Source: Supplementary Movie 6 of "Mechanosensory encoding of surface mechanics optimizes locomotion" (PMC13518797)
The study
The authors ask what the gentle touch receptor neurons (TRNs: ALM, AVM, PVM, PLM) of the C. elegans body wall sense while the animal moves, and what the ion channel MEC-4 does there. They combine behaviour tracking, calcium imaging, traction force microscopy and modelling.

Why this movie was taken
It is the control recording of TRN calcium during free crawling; a separate movie shows a mec-4 mutant. One young adult control worm crawls on a soft polyacrylamide gel (1.25 kPa) without food. TRNs express GCaMP6s (green, brighter when calcium rises) and calcium-insensitive tagRFP (red, reference for the ratio); the two channels appear overlaid, so overlap looks yellow. The body is also visible by autofluorescence. Neurons are not labelled in the frames. Widefield epifluorescence, 20x objective, two cameras, 8 frames per second for 2 min; the stage moves automatically to keep the worm in view, and focus is adjusted by hand. Printed clock 0 to 119 s. Scale bar 200 µm.

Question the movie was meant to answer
Does the calcium signal in the touch receptor neurons change while the worm crawls freely on a soft gel, and does any change relate to its movement?

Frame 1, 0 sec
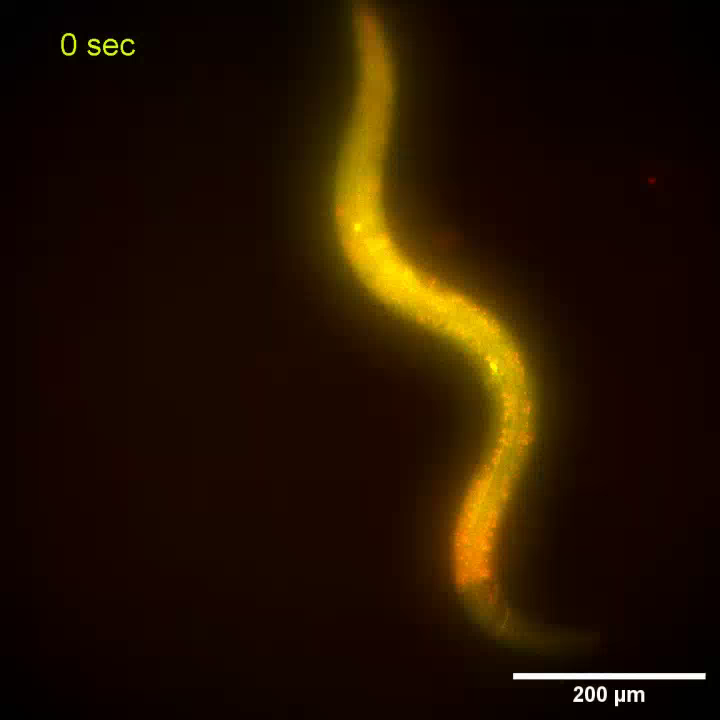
The touch receptor neurons (TRNs) of *C. elegans* run long, straight processes just beneath the cuticle, attached to the epidermis. ALM and AVM cover the anterior body, and PVM and PLM the posterior. MEC-4 is the pore-forming subunit of their mechanotransduction channel. In touch experiments, skin indentation opens it, depolarizes the neuron and raises calcium. A crawling worm lies on its side and passes dorsoventral bends along its body, so its own muscles rhythmically stretch and compress these neurons. The experiment asks whether that self-generated strain, or traction against the soft gel, is itself sensed as calcium changes, read as GCaMP6s relative to tagRFP.

The worm now holds an undulatory posture. Its head is the dim, narrow end beyond the abrupt front edge of the granular, autofluorescent gut, where the pharynx lies, and its tapering tail reaches the edge of view. Two compact spots are probably TRN cell bodies: by position ALM or AVM in the one nearer the head, and PVM in the posterior body. They sit in opposite bends, the ALM/AVM candidate on the concave side and the PVM candidate toward the convex side, so their local strain may differ. The ALM/AVM candidate looks relatively richer in GCaMP6s, but a single frame cannot show whether calcium is raised, and gut autofluorescence contributes to both channels.

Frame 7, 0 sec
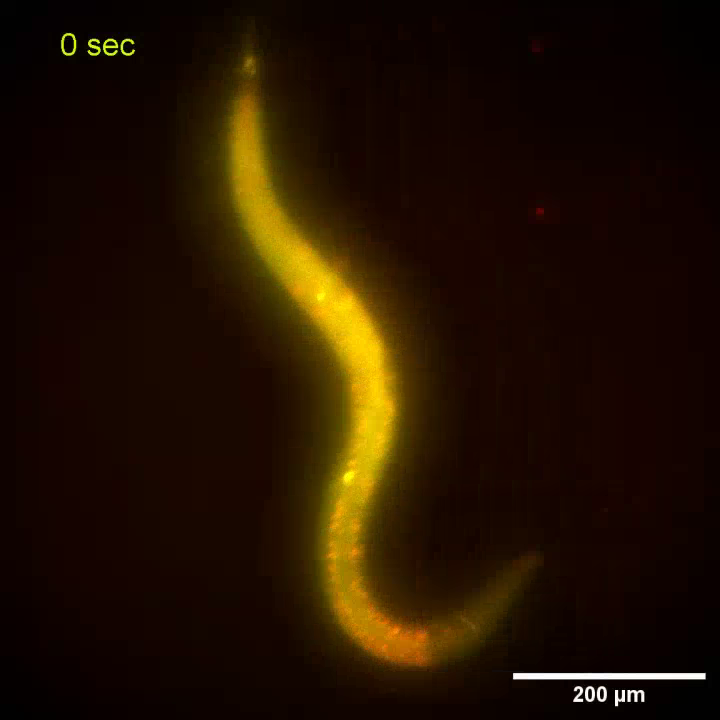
The worm crawls forward, its body sliding through bends that stay nearly fixed on the gel, as judged against a stationary speck. On the worm itself, each bend therefore passes tailward. The dim end beyond the gut's abrupt edge leads, as expected of the head, and carries a faint process near the probable nerve ring. The tapering rear end carries spots consistent with PLM. By position, the neuron nearer the head is probably ALM, or perhaps AVM, and the other PVM.

Muscle-driven bending has changed the strain around both neurons in under a second. The ALM/AVM candidate has left the concave side of one bend and is entering the convex side of the next, so local compression probably gives way to stretch. The PVM candidate has moved from a convex flank toward the straight stretch between bends. The ALM/AVM soma looks larger and brighter, but focus could explain this. No clear calcium transient can be called, and GCaMP6s may lag so brief a strain cycle.

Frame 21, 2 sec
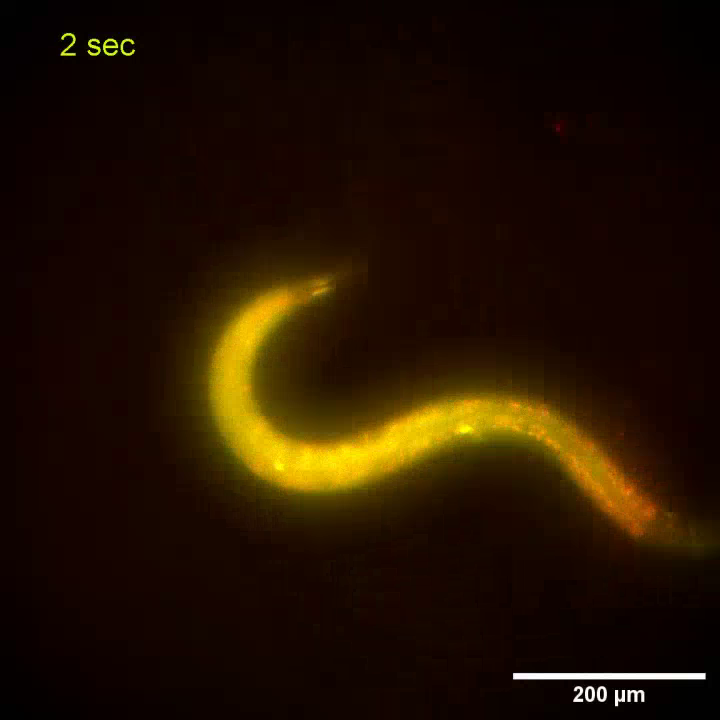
The worm keeps crawling forward, and the bending wave reverses the probable strain on both mid-body neurons in about 2 s. Its body follows the head around a deep bend, and the head has now left the view. The ALM/AVM candidate rides around the outer, convex flank, crosses the straight stretch, and now lies inside the next, opposite bend, so stretch has probably given way to compression. The PVM candidate goes the other way, from the concave flank of one bend to the outer flank of the deep bend. Both sit on the same flank, so they are strained roughly in antiphase.

While outside the bend and just after it, the ALM/AVM candidate looks relatively richer in GCaMP6s. That would fit stretch-driven MEC-4 opening and calcium entry, but focus and changing gut background prevent calling a transient. The PVM candidate shows no clear matching rise.

Two parallel elongated spots in the curling tail are probably the left and right PLM somas, which supports the head–tail assignment.

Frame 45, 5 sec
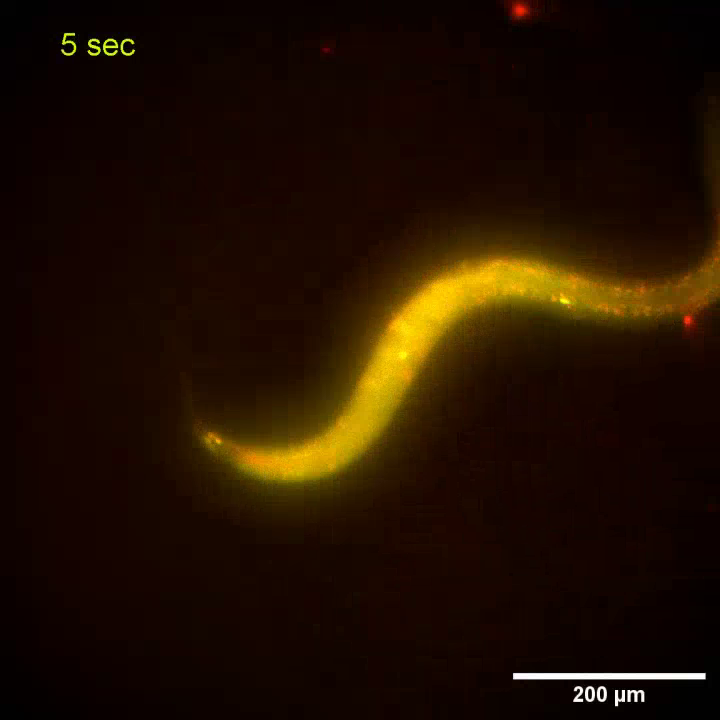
The worm keeps crawling forward and passes roughly one more full bending wave along its body, so each neuron's strain reverses and then returns in about 2.5 s. The ALM/AVM candidate starts inside one bend, travels around the outer flank of the next, crosses the straight stretch, and is again inside a bend before it nears the following straight stretch. The PVM candidate goes from the outer flank, through the opposite bend, to the outer side again, and now sits between bends. It often rides near mid-width, close to the neutral axis, so bending probably strains it less.

On this second outer pass the ALM/AVM candidate shows no clear GCaMP6s rise, which weakens the stretch-driven calcium entry suggested earlier. Its signal was stronger inside the bend, but focus could explain that. The PVM and PLM candidates show no sustained transient. Any MEC-4 response may be small, or GCaMP6s may average over this short cycle.

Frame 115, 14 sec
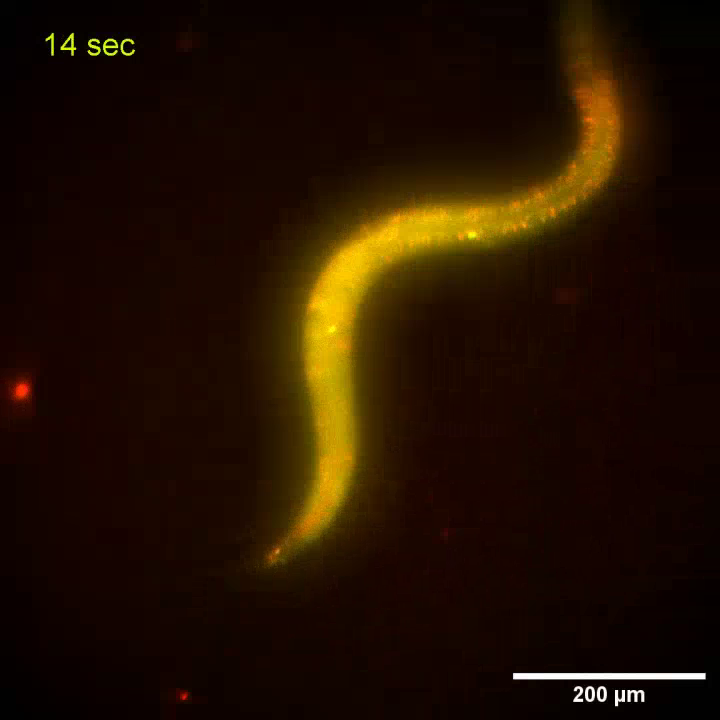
The worm sustains forward crawling, advancing about 0.6 mm relative to specks on the gel. Roughly three bending cycles, each nearly 3 s, take the ALM/AVM candidate alternately inside and outside bends. Progress slows briefly around 10–11 s, when the head returns to view in a sharp swing. The worm then continues forward without reversing, and by 14 s its head is again leaving view.

The ALM/AVM soma stays near the same body edge, where bending strain should be high. AVM's ventral position would explain this, but body roll could put ALM there too. The soma looks GCaMP6s-rich both inside and outside bends, so its signal does not visibly follow the strain cycle. The PVM candidate stays mostly near mid-width, with no clear transient, although its tagRFP is too bright on the display to judge a ratio. The PLM candidates lose GCaMP6s relative to tagRFP gradually, by about a quarter between 5 and 15 s, while their tagRFP stays steady, which defocus alone explains poorly. PLM calcium may be settling, or GCaMP6s may be bleaching. If MEC-4 opens each cycle, the calcium it adds is probably small or blurred by slow GCaMP6s decay.

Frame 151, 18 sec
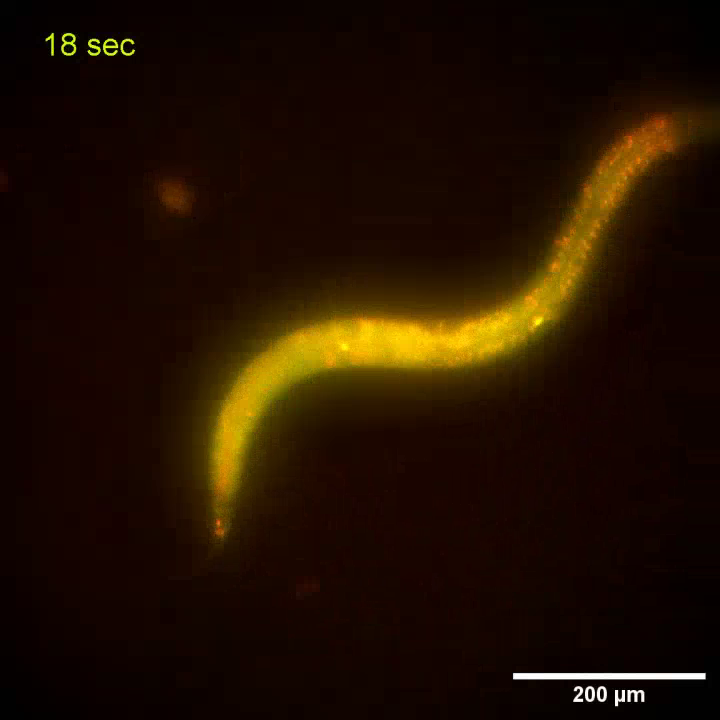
The worm crawls faster by bending more often. It completes about two cycles of roughly 2.2 s and advances about 0.4 mm past specks on the gel, against nearly 3 s per cycle before. Its advance per cycle stays near 0.2 mm, so grip on the soft gel has probably not changed and the motor circuit sets speed through wave frequency.

The ALM/AVM candidate swings from outer flank to inside and back to outer flank twice, so its stretch and compression now alternate faster. In touch experiments MEC-4 currents respond to the onset and rate of indentation, so faster bending might be expected to add calcium. Yet its soma stays GCaMP6s-rich inside bends and looks no greater in GCaMP6s relative to tagRFP when outside at 18 s. The PVM candidate, still mostly near mid-width, also shows no sustained rise.

The PLM candidates finish the gradual decline seen earlier: relative to tagRFP, their GCaMP6s is now about half what it was at the start, through opposite tail bends alike. Their tagRFP has not fallen, so focus is a poor explanation, and the other somas keep their GCaMP6s, so uniform bleaching is too. A slow fall in PLM calcium is possible, though less scattered gut light or local bleaching could contribute. Small somatic signals, or calcium confined to the processes, could still be missed.

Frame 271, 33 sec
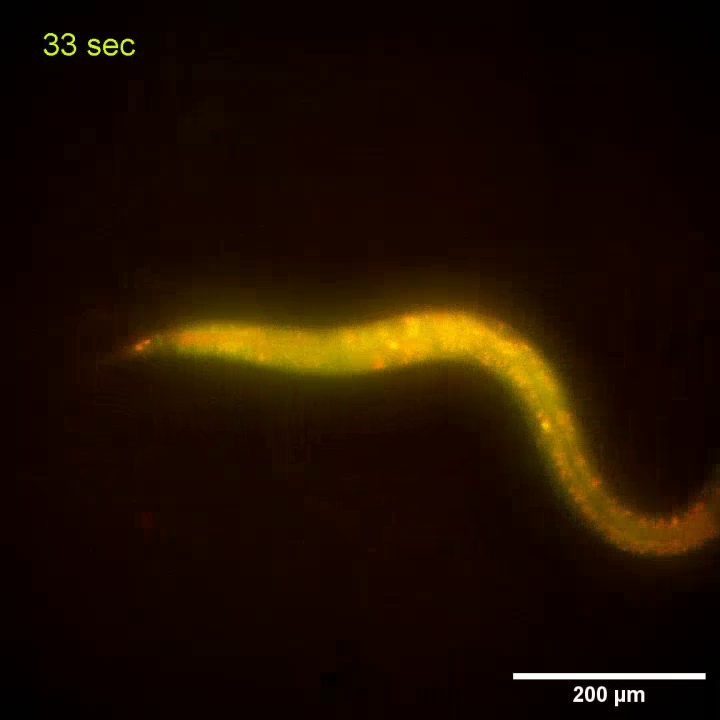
The worm keeps crawling forward but slows, from about 0.1 mm/s to roughly 0.07 mm/s, judged against specks on the gel. Its motor circuit keeps sending bends tailward, but curvature is now uneven: at 28 and 33 s the anterior body bends sharply while the posterior is nearly straight. Muscle contraction therefore probably strains the anterior TRN processes more than the posterior ones at these moments.

The ALM/AVM soma loses GCaMP6s signal slowly, by about 40% between 18 and 33 s. It is bright on the outer flank at 18 s, still distinct on the inner flank at 26 s and weak on the outer flank at 31 s, so the decline runs across bends and does not follow stretch. It shows at comparable positions in the light field and with similar gut light behind the soma, so uneven illumination does not explain it. The PVM candidate falls more modestly, by about a fifth. A shared, slow calcium fall as crawling slows is therefore possible. Focus also softens, however, and tagRFP is partly clipped on the display, so the ratio is not secure, and bleaching could contribute. The PLM candidates stay tagRFP-rich throughout, with no visible transient.

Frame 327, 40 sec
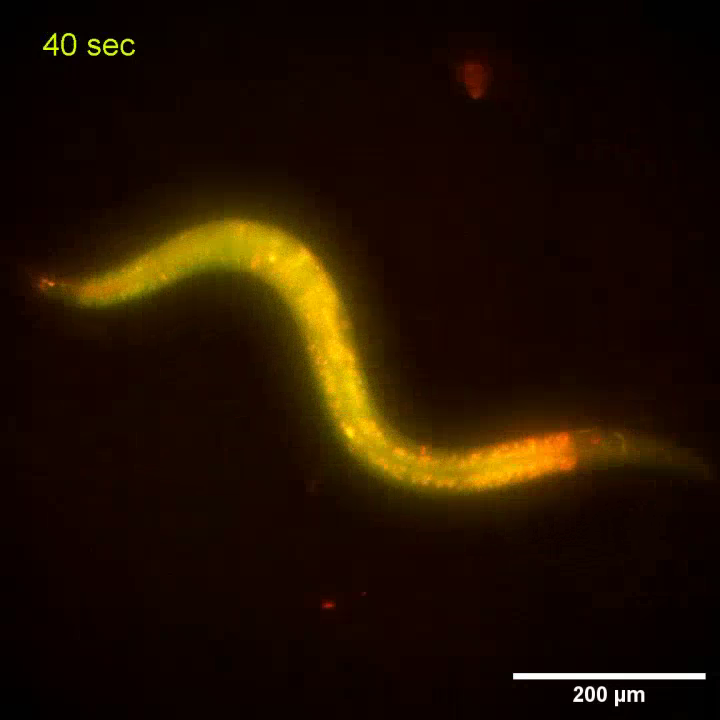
The worm changes direction. Until about 39 s it crawls forward at roughly 0.07 mm/s, with each bending cycle now taking about 3.5 s. By 40 s, judged against two specks on the gel, its tail and the PVM candidate have moved back along the track, the soma by more than 0.1 mm. This is the first clear reversal, and it brings the head back into view. In other work, AVA and related interneurons drive backward crawling, and ALM and AVM activation by touch can trigger it. Off food, worms also reverse spontaneously.

The ALM/AVM candidate is hard to separate from the gut just before the turnaround. At 40 s it lies toward the outer flank, compact but still well below its level in the first 18 s: its GCaMP6s signal stays as low as at 33 s even though the gut light around it is brighter. The earlier decline has therefore not recovered, and no rise precedes the reversal, so this soma gives no sign of having triggered it. PVM and PLM candidates show no clear transient.

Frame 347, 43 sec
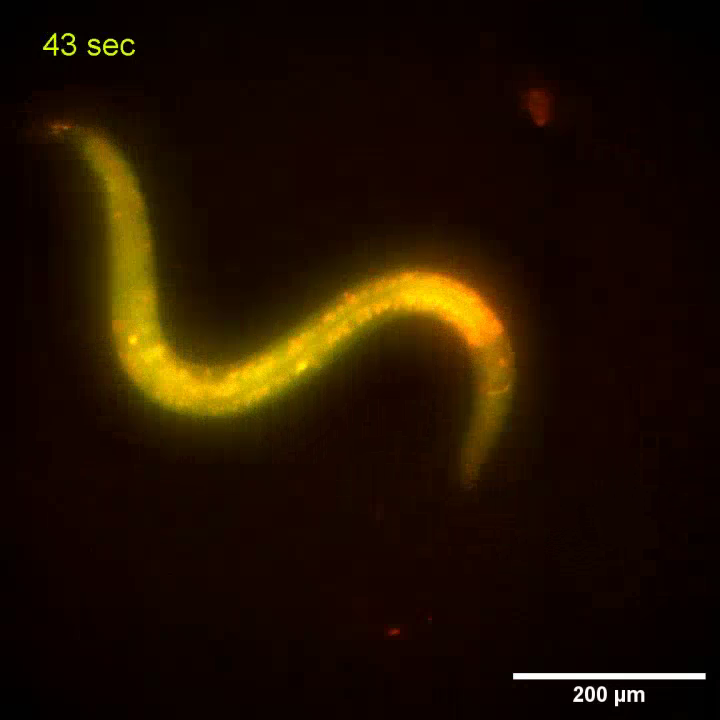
The worm pauses, then backs up in earnest. From 40 to about 41.5 s its body barely moves on the gel while its head curls sharply. The tail then leads and bends pass headward, as expected if the backward motor circuit has taken over. The ALM/AVM soma travels roughly 0.3 mm rearward along the track in under 2 s, more than twice the recent forward speed. The bend crest drifts headward relative to the gel specks, so the worm probably slips somewhat.

Backing reverses the order of strain. The ALM/AVM candidate leaves an outer flank, passes inside the next bend and reaches the straight stretch beyond, so stretch gives way to compression and then eases. It stays compact and GCaMP6s-rich throughout, again without following bending. A modest reversal-related rise is possible, but thinner gut background or better focus could explain it. The PVM candidate reaches an outer flank and looks more distinct at 43 s, though defocus earlier could explain that. The PLM candidates remain tagRFP-rich even as the tail leads.

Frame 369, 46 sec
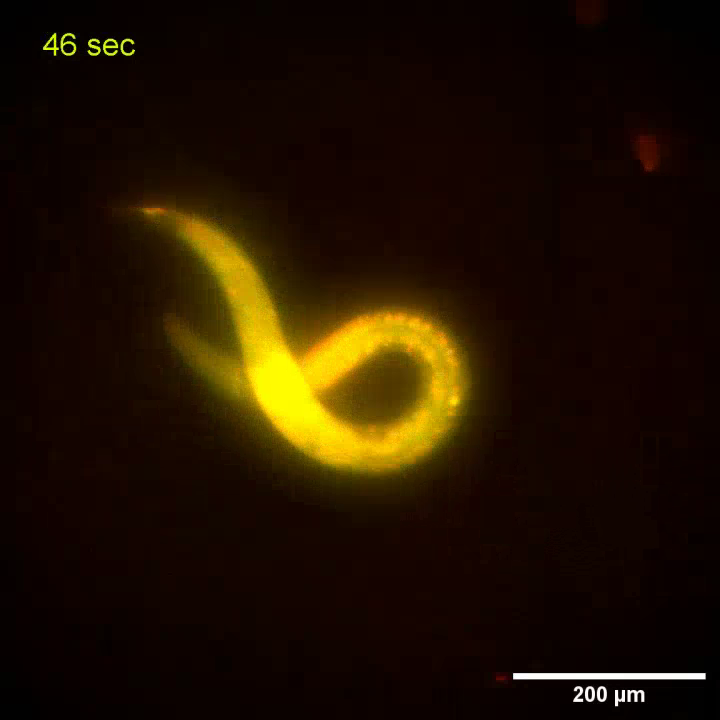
The worm ends its reversal with an omega-type turn. Backing continues until about 44 s and then stalls; the head straightens, bends hard to the opposite side, and crosses the mid-body by about 45.5 s. Forward movement resumes along the loop, sending the head out nearly opposite to its earlier heading. In other work, RIV and SMD motor neurons help drive such turns.

This turn keeps the ALM/AVM candidate on the outer flank for over 2 s, so its side is probably stretched for longer than in ordinary crawling. Its soma stays GCaMP6s-rich but shows no clear rise, again arguing against a large stretch-locked signal there. Omega turns are usually ventral, which would place this soma dorsally and favour ALM over the AVM suggested at 14 s, unless the worm rolled. The bright crossing is mainly two body segments' light adding up, so it is not evidence of calcium. The PVM candidate shows no clear transient before it is lost in the glow.

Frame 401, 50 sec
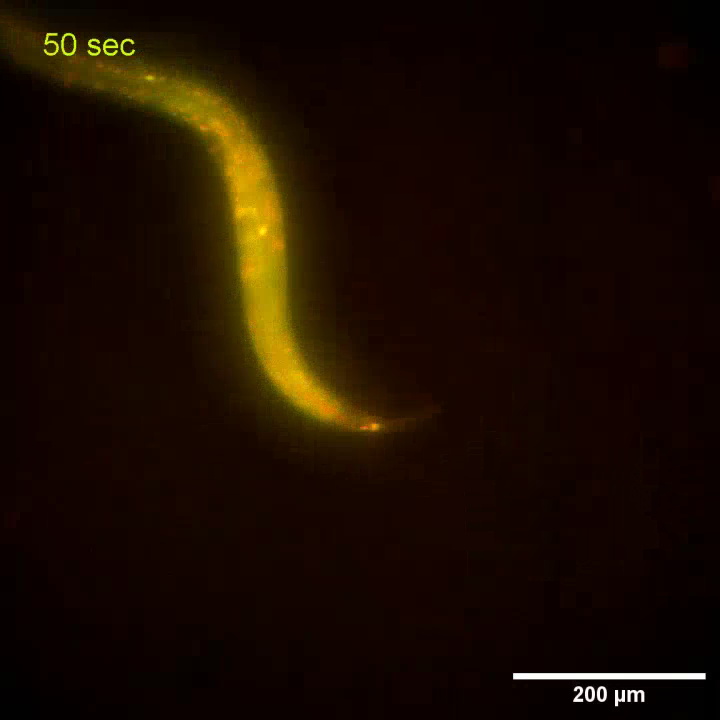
The worm completes its omega turn and escapes forward on the new heading. The loop opens within about a second as the anterior body slides past the tail. Tailward bends then carry the worm at roughly 0.12–0.2 mm/s past specks on the gel, about twice its pace before the reversal. The forward motor circuit has therefore probably re-engaged strongly, as in escape-like reorientation, though no external touch is visible.

Uncoiling releases the long stretch on the ALM/AVM candidate. It leaves the loop's outer flank, lies inside the next bend at 47 s, then alternates between outer flank and inside about every 1.5 s before nearing a straighter stretch at 50 s. It keeps to the same side of the body, so no roll is evident. Its soma stays compact through this fast strain cycle, with neither a clear fall after the sustained stretch nor a rise with each bend. At 48 s its GCaMP6s signal is about half again as strong as just before the reversal, at a similar place in the light field. Sharper focus may account for some of this, since the ratio to tagRFP changes little where tagRFP is not clipped. The PVM candidate re-emerges near mid-width; its clearer outline probably reflects loss of the overlap glow. The PLM candidates remain mostly tagRFP-rich; their slightly higher GCaMP6s at 50 s is too small and brief to call.

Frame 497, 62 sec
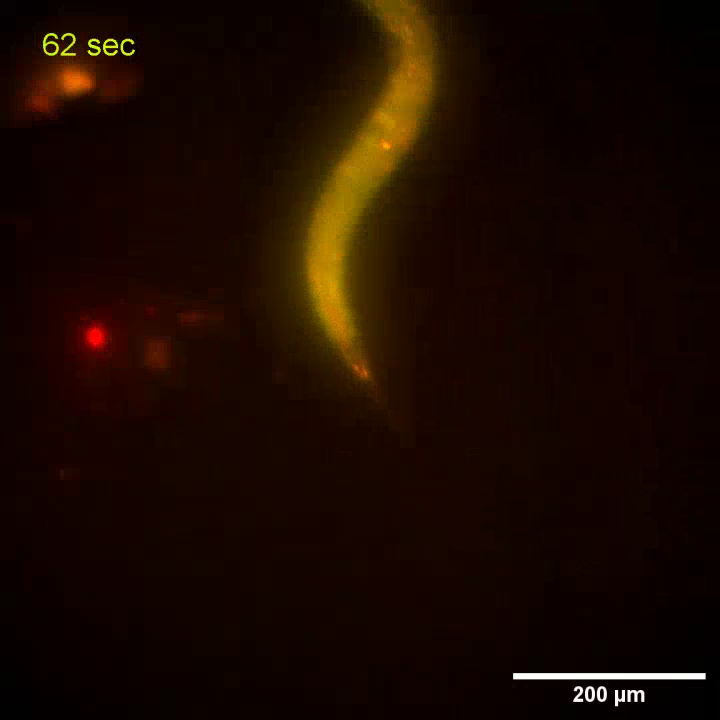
The worm settles from its escape-like run into slower forward crawling, with no further reversal. Its pace falls from up to about 0.2 mm/s to about 0.1 mm/s by 54–55 s and 0.07 mm/s by 60–62 s, judged against specks on the gel. The forward circuit therefore probably stays active but less strongly driven as post-turn arousal fades.

The ALM/AVM candidate leaves view by 54 s and shows only briefly at the edge afterwards, so mainly the posterior TRNs can be followed. Bends of both senses pass the PVM candidate, but it stays near mid-width, where bending should strain its soma little. It looks tagRFP-rich from about 51 s onward, at a nearly steady ratio. The change in look at 50–51 s comes as the posterior body moves off the brightly lit centre of view, where PVM's tagRFP had been clipped; the whole body dims for the same reason. It therefore does not report a calcium fall. GCaMP6s itself declines slightly, by perhaps a fifth from 52 to 60 s, which is too little to interpret.

The PLM candidates, resolved again as paired spots, remain tagRFP-rich through opposite tail bends, and the slightly higher GCaMP6s at 50 s does not persist.

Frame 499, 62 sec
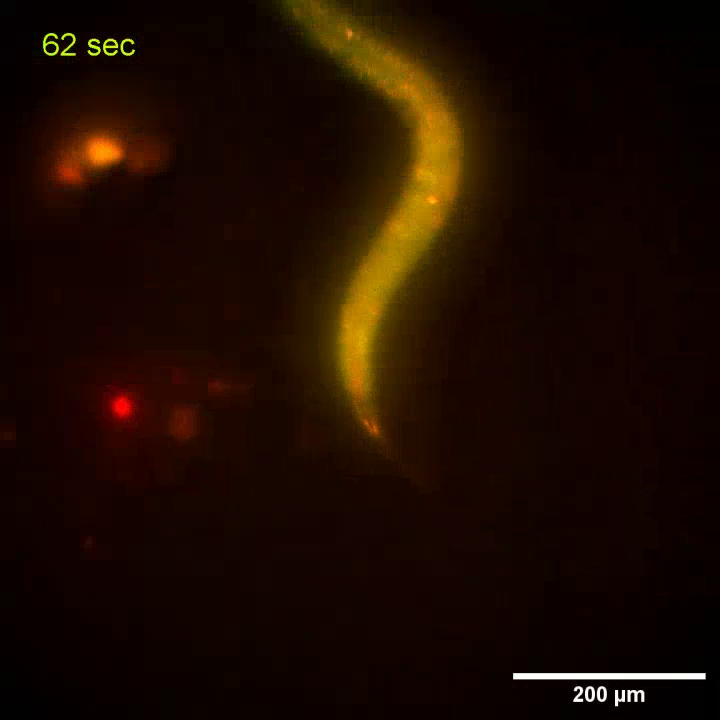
The worm keeps crawling forward by threading its body through bends that stay almost fixed on the gel. Between two moments within the same clock second, the PVM candidate and the tail each advance about 25–30 µm past the gel specks, while the posterior bend's crest barely shifts. The forward circuit therefore still appears engaged, without a pause or reversal.

The PVM candidate moves from the straight stretch between bends toward the start of the next one. It stays close to mid-width, so its soma is probably strained little. It looks much the same in GCaMP6s relative to tagRFP, and the paired PLM candidates remain tagRFP-rich, so neither shows a visible calcium response to this small step.

More of the anterior body comes back into view, largely through stage recentring. It carries a compact spot roughly 200 µm ahead of PVM, the spacing that separates PVM from the ALM/AVM candidate earlier in the recording, so this is probably the same neuron. It lies near the dim edge of view, so its appearance is not evidence of rising calcium.

